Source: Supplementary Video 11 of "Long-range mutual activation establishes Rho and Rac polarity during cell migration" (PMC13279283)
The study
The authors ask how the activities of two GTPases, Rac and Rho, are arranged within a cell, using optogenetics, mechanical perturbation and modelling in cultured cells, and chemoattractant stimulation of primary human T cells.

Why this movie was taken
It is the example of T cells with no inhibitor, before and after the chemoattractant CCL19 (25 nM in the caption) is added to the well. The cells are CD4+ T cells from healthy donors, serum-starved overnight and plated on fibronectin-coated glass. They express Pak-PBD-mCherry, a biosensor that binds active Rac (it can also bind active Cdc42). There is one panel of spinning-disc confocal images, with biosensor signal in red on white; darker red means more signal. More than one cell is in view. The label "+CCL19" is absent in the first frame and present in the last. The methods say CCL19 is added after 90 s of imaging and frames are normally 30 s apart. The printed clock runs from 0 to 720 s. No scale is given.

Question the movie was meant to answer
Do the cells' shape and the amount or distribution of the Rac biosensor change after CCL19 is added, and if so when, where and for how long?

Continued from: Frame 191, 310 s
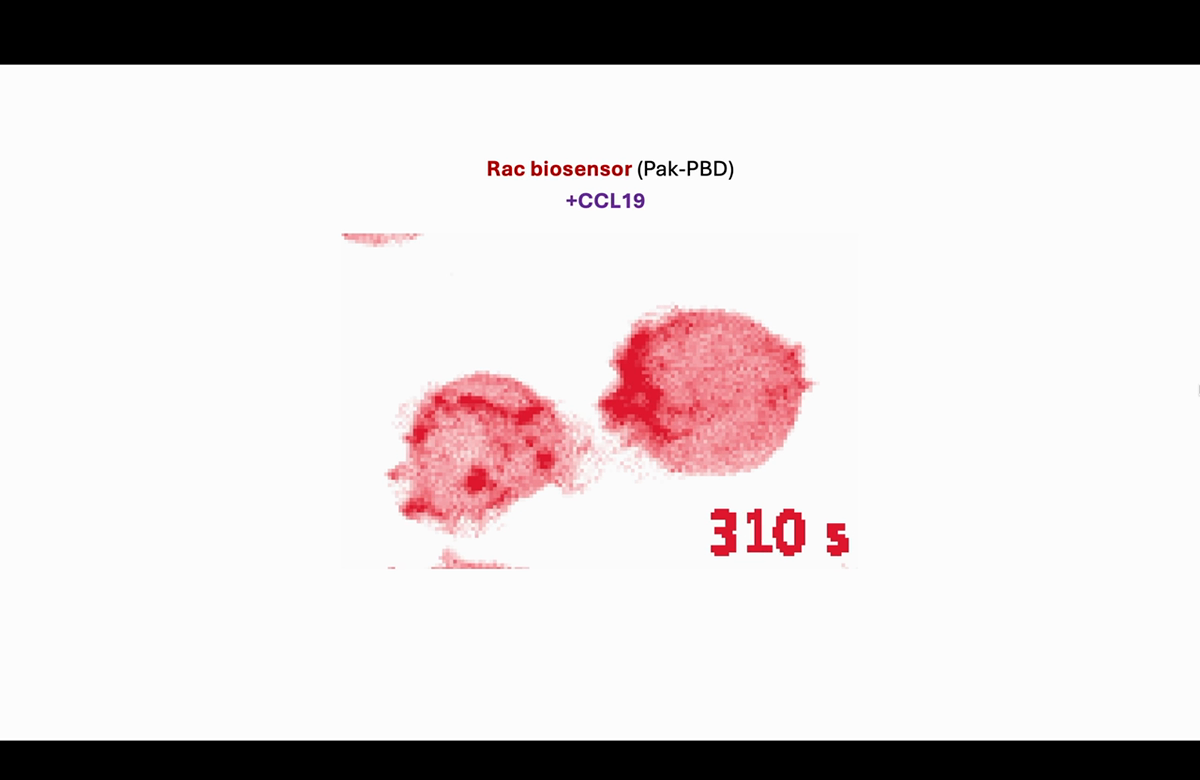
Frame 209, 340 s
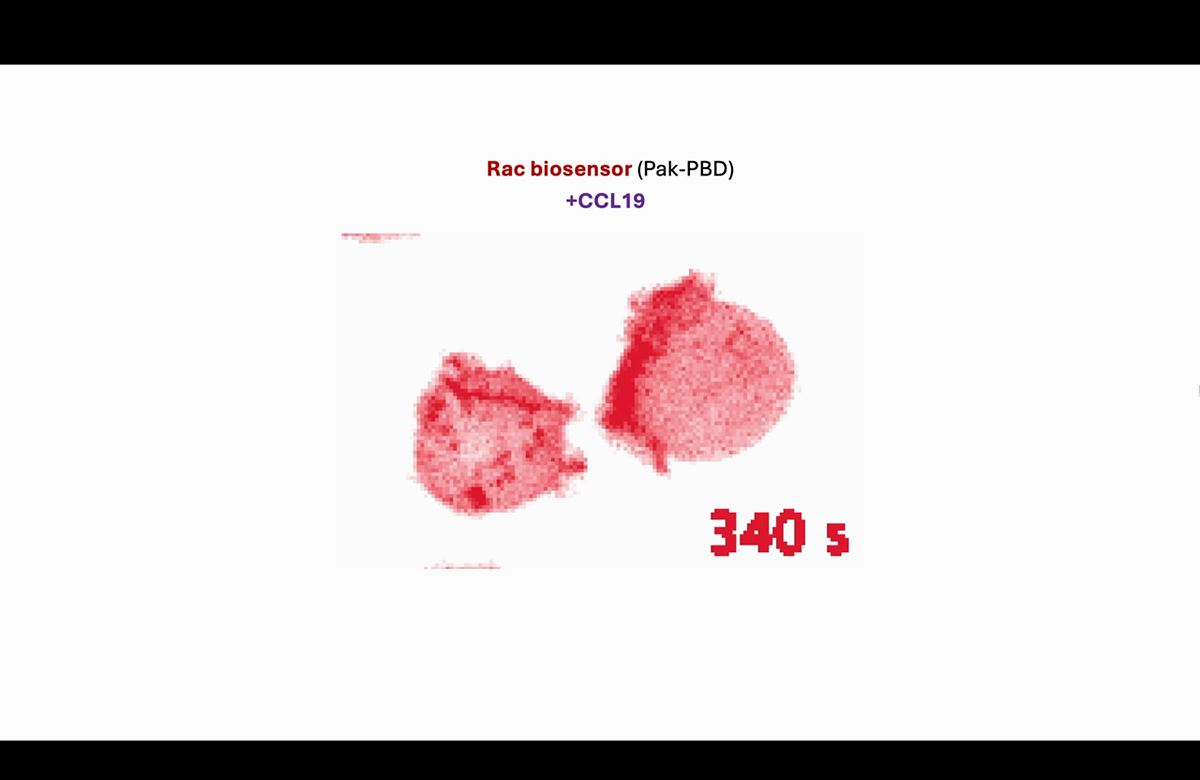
The large T cell completes its switch from two ends to one broad front by 340 s, 250 s after the CCL19 label appears. By 320 s its far end has lost its spikes and residual enrichment, leaving a smooth, rounded margin. Pak-PBD now concentrates in one band that extends sideways, forms sensor-rich knobs at both ends by 330 s, then fills one end into a broad lobe while a spike projects from the other. Rac activity probably recruits neighbouring membrane and drives branched actin across this front, while competition, membrane tension or Rho contractility silences the rest; Rho is not imaged. Stacked folds may still exaggerate the band. The rounded margin draws in slightly, perhaps the first forward movement, but too little to call migration.

The smaller cell stays multipolar. Its fringe toward the large cell is gone by 320 s, when points and a faint strand appear elsewhere. It flattens its opposite side by 330 s, then rounds that side by 340 s as a long ridge crosses its surface and short projections form toward the large cell.

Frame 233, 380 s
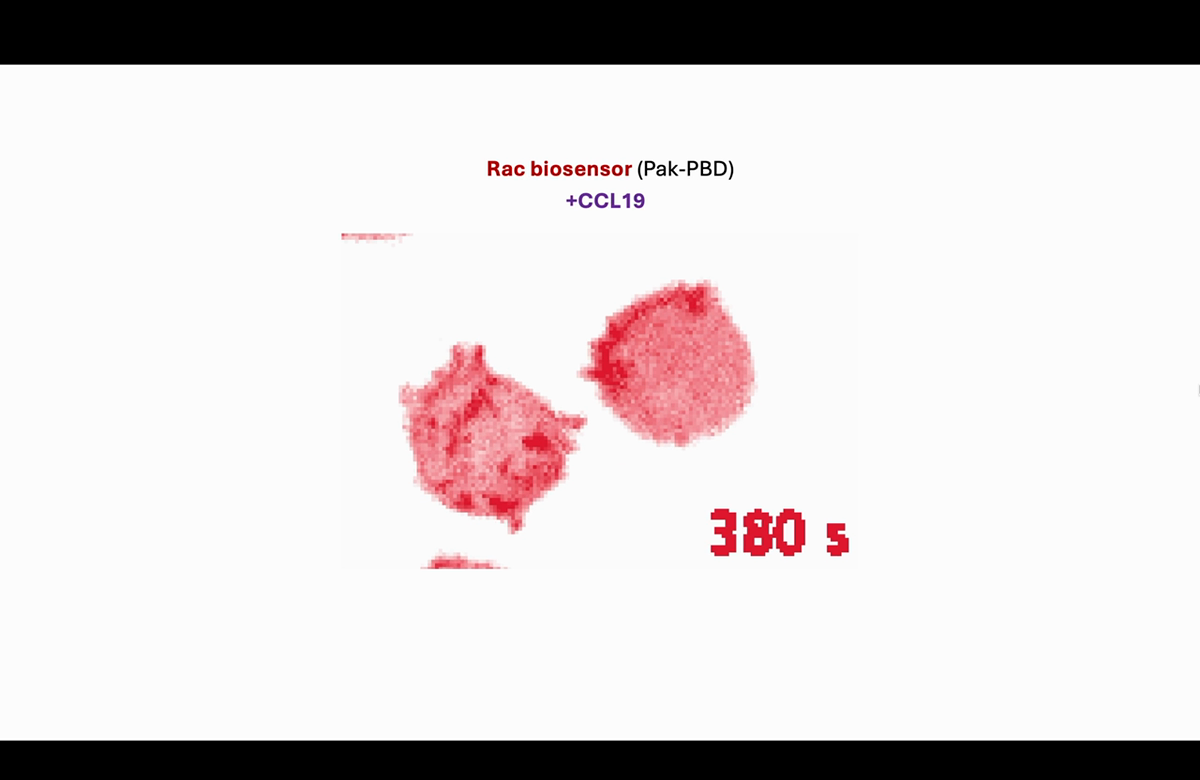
The large T cell now shifts its body toward its single Rac-rich front, about 290 s after the CCL19 label appears, but mainly by drawing in its rear. Its smooth, unenriched rear advances steadily from 340 to 380 s, by roughly a fifth of a cell diameter, while the front edge gains less than half as much. The footprint therefore shrinks by about a quarter. The smaller cell shows no matching shift, so this is not field drift. Rho-driven squeezing at the rear, or adhesion and pull at the front, could move the body. The in-plane signal also falls by about a quarter in this cell but not in its neighbour, so part of it may have lifted out of the optical section, and this is only weak evidence of migration.

The front keeps its side while changing form: by 350 s ridges fold back over the cell, then two projections grow at its corners by 360 s. Both shorten by 380 s, leaving a thin Pak-PBD arc and a smaller, rounder cell. The loss of folds probably removes stacked signal, yet the remaining arc supports genuine front enrichment.

The smaller cell stays multipolar, replacing a frayed veil with narrow projections and reorienting its surface ridge without gaining a stable front.

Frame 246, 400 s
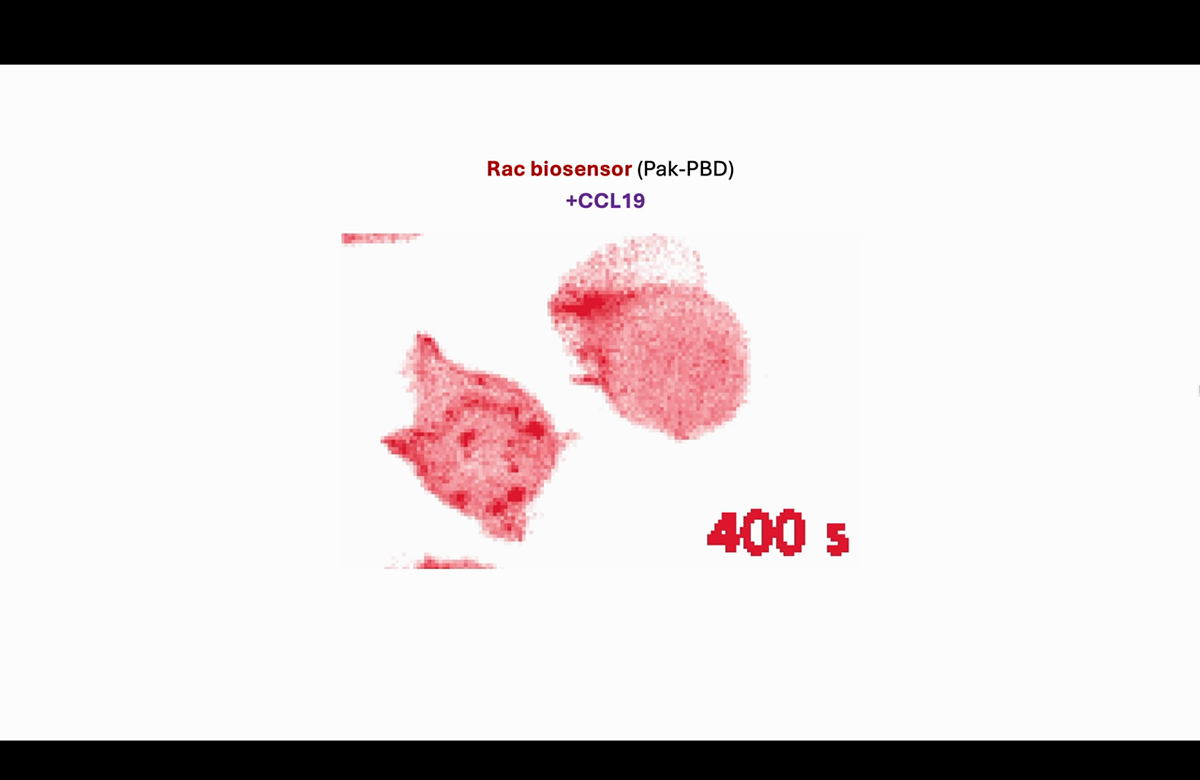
The large T cell turns its Rac-rich front into a broad, thin leading sheet about 310 s after the CCL19 label appears. At 390 s the Pak-PBD arc straightens into a band between two corner projections, with a faint fringe beyond it. By 400 s a pale veil reaches roughly a third of a cell diameter ahead, up to the field edge. A bleb would probably fill with soluble probe, so this sparse signal favours a lamella driven by branched actin, too thin to hold much probe. Its paleness therefore need not mean low Rac activity, though part may lie out of focus. A dense wedge at one end of its base may be active Rac or thicker, folded membrane. The flank toward the smaller cell keeps only short spikes, so the front turns somewhat away from that neighbour. The body advances only slightly, so protrusion now outpaces translocation.

The smaller cell becomes four-cornered, then draws two corners on its far side into points joined by a paler sheet. Its surface ridge bends into an arc and several dense patches persist, so it stays multipolar.

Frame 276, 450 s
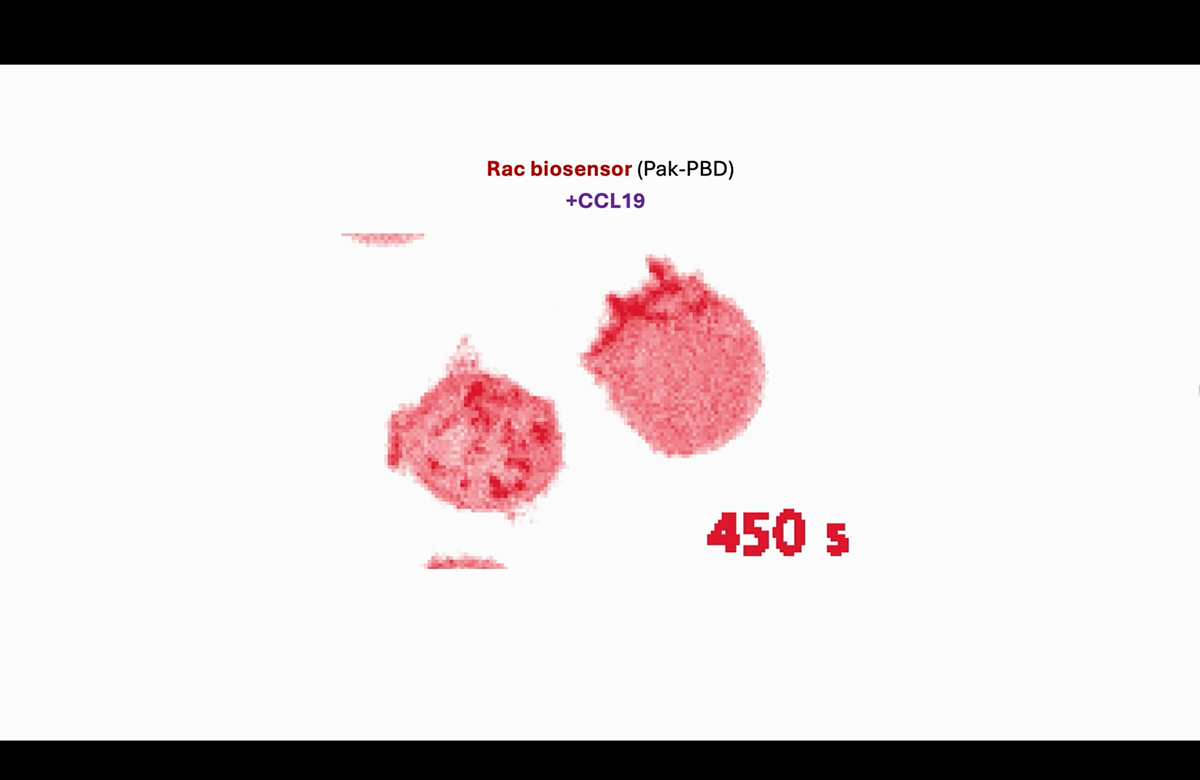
The large T cell turns its thin leading sheet into a brief, body-wide elongation, then pulls it back and slips rearward, so its front persists while migration fails. At 410 s Pak-PBD-rich spikes form at the front, and the rear puts out a pale, low-sensor taper. By 420 s the body has stretched to fill the former veil region behind ragged, enriched patches, reaching the field edge, so its full length is not seen. This suggests that cytoplasm follows the lamella forward while the rear stays anchored, though a bleb-like inflow is possible. The front retracts from 430 s and the cell rounds up by 440 s, probably because weak front adhesion gave way to cortical tension, perhaps Rho-driven. By 450 s the rear and body lie about a tenth of a cell diameter behind their 400 s position, while the smaller cell has not shifted, so the earlier advance is partly undone. Even so, the enrichment stays on the same side, a thin arc at 440 s crumpling into dense folds by 450 s, 360 s after the CCL19 label appears. Its polarity therefore outlasts each protrusion, although folding exaggerates the signal.

The smaller cell hooks and withdraws its long point by 430 s, then rounds up with scattered patches, still multipolar.

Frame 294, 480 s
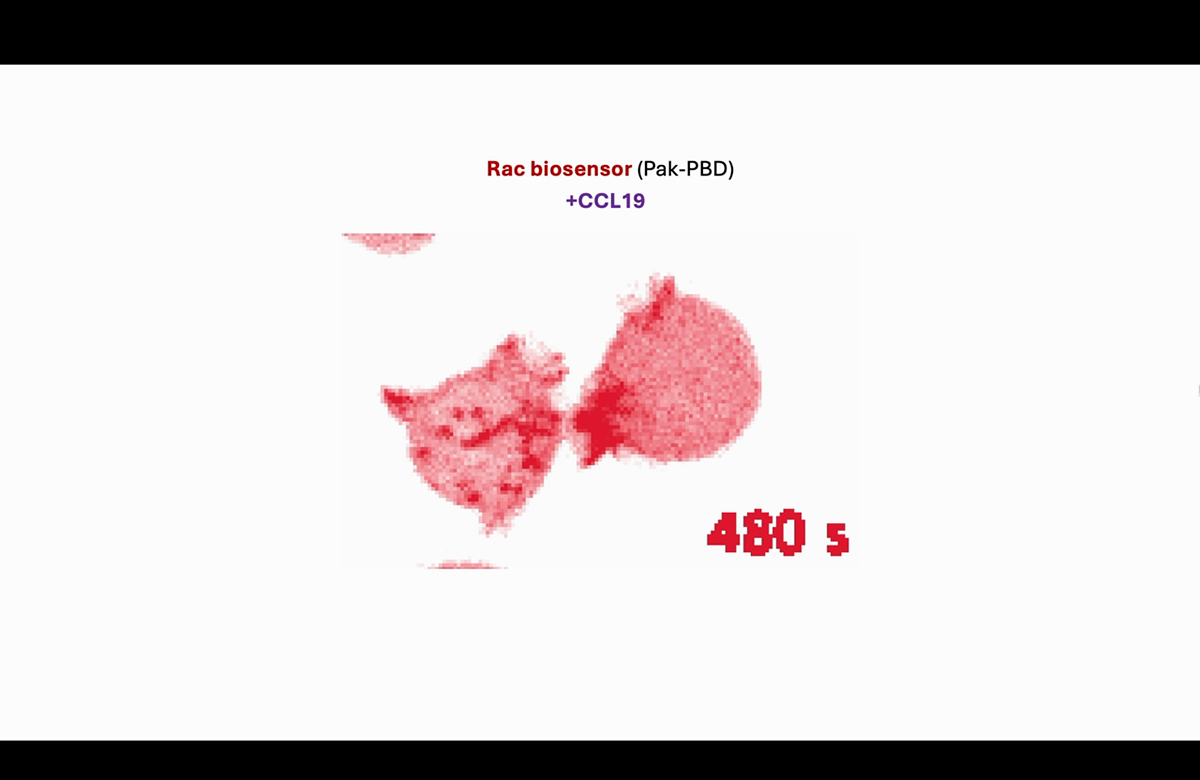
The large T cell steers by shifting Rac-linked activity within its existing front, turning back toward its neighbour 390 s after the CCL19 label appears. By 460 s the crumpled front separates into two Pak-PBD-rich patches. At 470 s a thin band links its corners, with a dense wedge at the one nearer the smaller cell. By 480 s that wedge has grown, while the stretch between becomes straight and pale and the other corner keeps a small spike. Probably the two zones compete for shared activators or through membrane tension, with contraction flattening the margin between them; compacted folds may exaggerate the wedge. The smooth rear barely moves, so the cell redirects without migrating.

The smaller cell aligns a surface ridge with a point facing the wedge by 470 s, and faint signal bridges the gap at 480 s. The wedge forms before this apparent contact, so touch probably did not start the turn, though it could reinforce it. The smaller cell also builds a sensor-rich horn on its far side and other projections, remaining multipolar.

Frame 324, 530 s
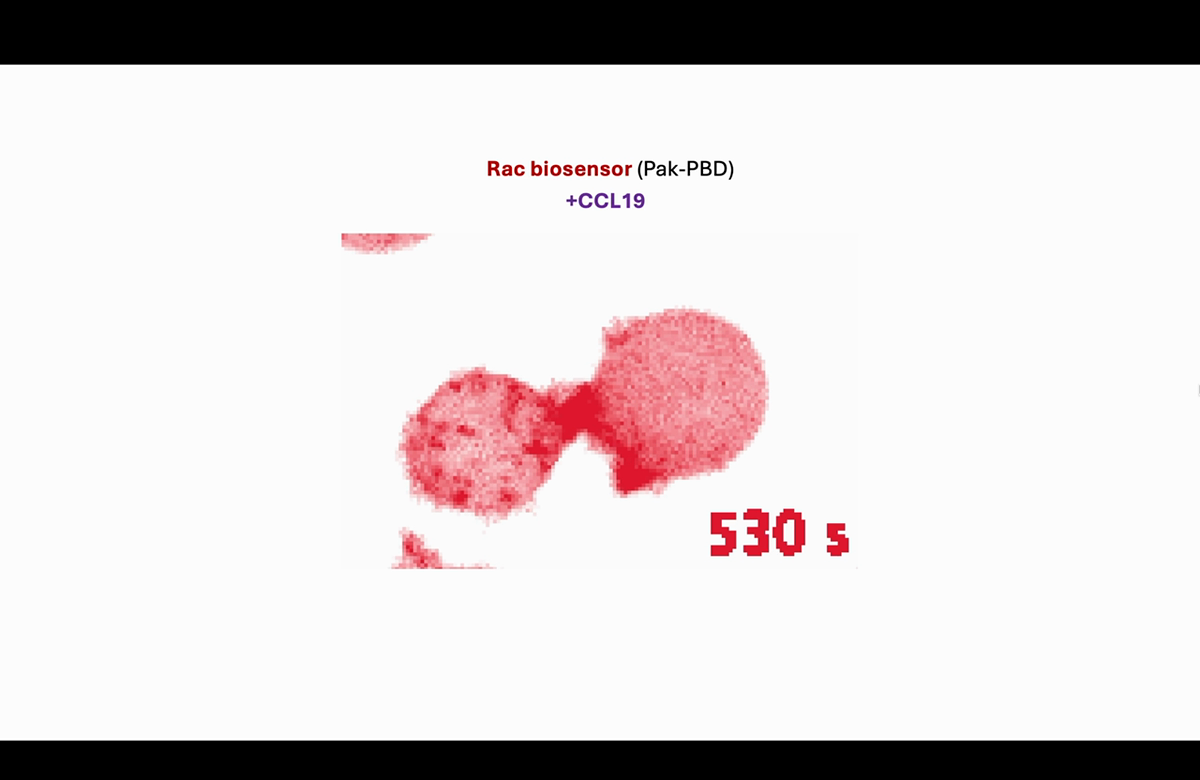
The large T cell now commits its front to its neighbour, turning a brief touch into a sensor-rich bridge by 530 s, 440 s after the CCL19 label appears. At 490 s its wedge spreads into a fan against the smaller cell, but by 500 s the broad contact has parted, leaving only a thin, pale strand between the two. A Pak-PBD-rich finger rooted in the large cell then forms close to that strand at 510 s, with faint signal still ahead of its tip, and by 520 s it joins the smaller cell and thickens. The cells may therefore never have fully separated, and a surviving tether could have guided the bridge. Active Rac probably extends the finger through actin, and adhesion may stabilise it, although overlapping membranes could darken the bridge. A second zone slides along the large cell's adjacent flank and sharpens into a wedge, still linked to the bridge by an enriched band, so the front is divided but one-sided. The rear does not advance toward the neighbour.

The smaller cell replaces its far-side horn with a dense ridge, then a pale, frayed fringe, before rounding up by 530 s. Its signal strengthens beside the bridge, perhaps a first bias, but scattered patches persist. A cell at the field edge also extends a sensor-rich projection from 520 s.

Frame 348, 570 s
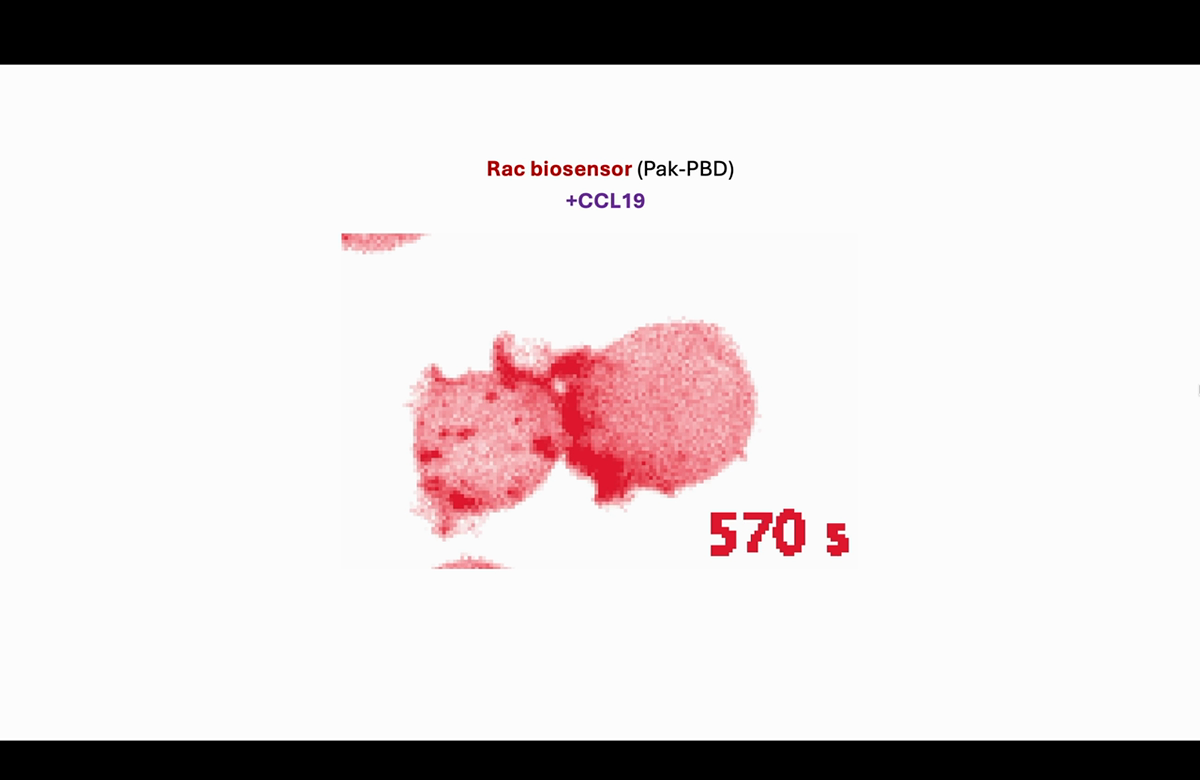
The two T cells now draw together, turning the narrow bridge into a broad contact by 570 s, 480 s after the CCL19 label appears. The smaller cell's far margin shifts inward mainly by 540 s, while the large cell's smooth rear advances slightly, mostly by 550 s; these opposite movements rule out field drift. Adhesion with contraction of the bridge could pull both cells, although protrusion by the large cell's front would also help close the gap.

The large cell keeps its Pak-PBD enrichment at the contact. Its second zone stretches along the free flank through 560 s, then gathers back beside the contact by 570 s, forming one nearly continuous front, probably because local Rac feedback lets nearby zones merge. Overlapping membranes may exaggerate it, and a small gap shows the contact is not uniform.

The smaller cell raises a ridge and then a spike beside the contact, but its scattered patches and frayed far side keep it multipolar. The field-edge cell's projection pales and withdraws by 550 s.

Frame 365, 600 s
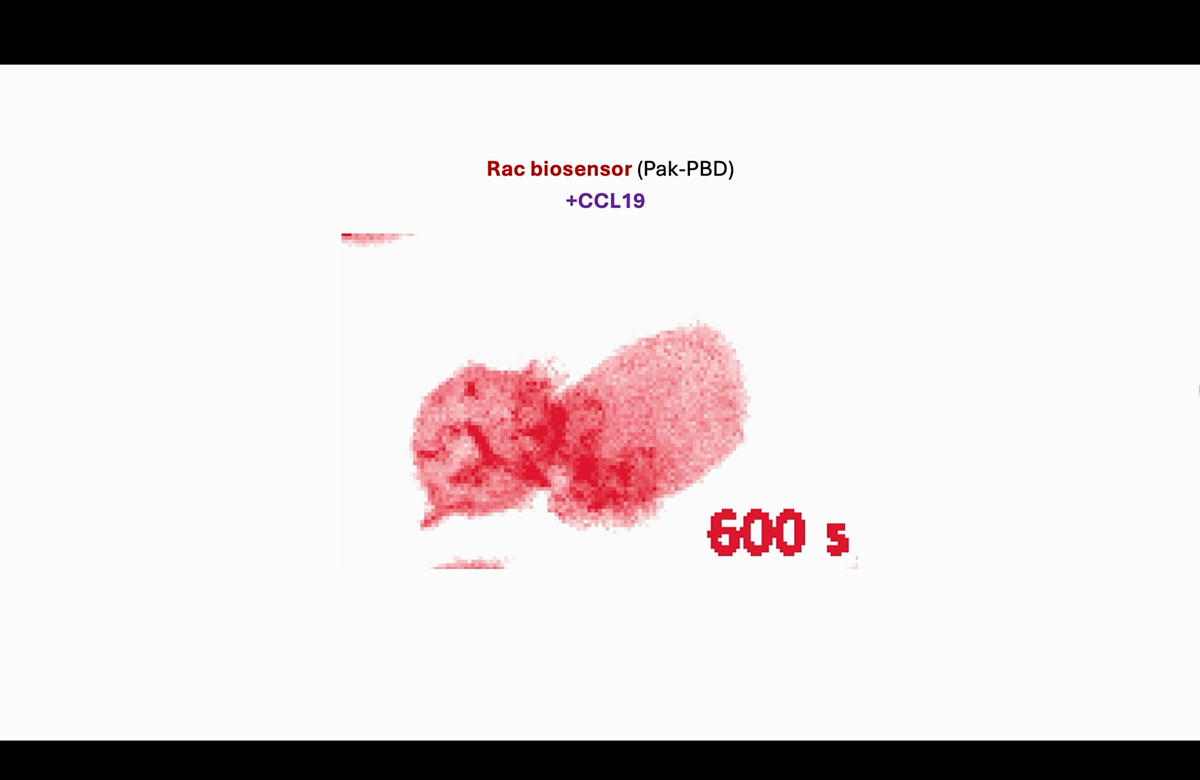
The large T cell keeps its front on the contact side but moves the Pak-PBD enrichment from its margin back across its surface, 510 s after the CCL19 label appears. By 580 s the front forms one dense, straight band, with a pale veil spread into the notch beside the smaller cell. The veil is gone by 590 s, when a wedge with ridges trailing inward replaces it. By 600 s these have broken into a patchy mesh behind a pale fringe. The thin sheet probably folded back into dorsal ruffles, as at 260 s, though overlap with the smaller cell could add signal at the contact. The body also lengthens along its front–rear axis and narrows across it, reaching about one and a half times as long as wide. Its smooth rear advances only slightly but tapers and grows paler than the interior, probably because it thins into a tail.

The smaller cell raises a dense horn beside the contact at 580 s, then absorbs it by 600 s. Its enrichment broadens near the contact while a point forms on its far side, perhaps an emerging axis, but large curved surface ridges show it has not settled on one front.

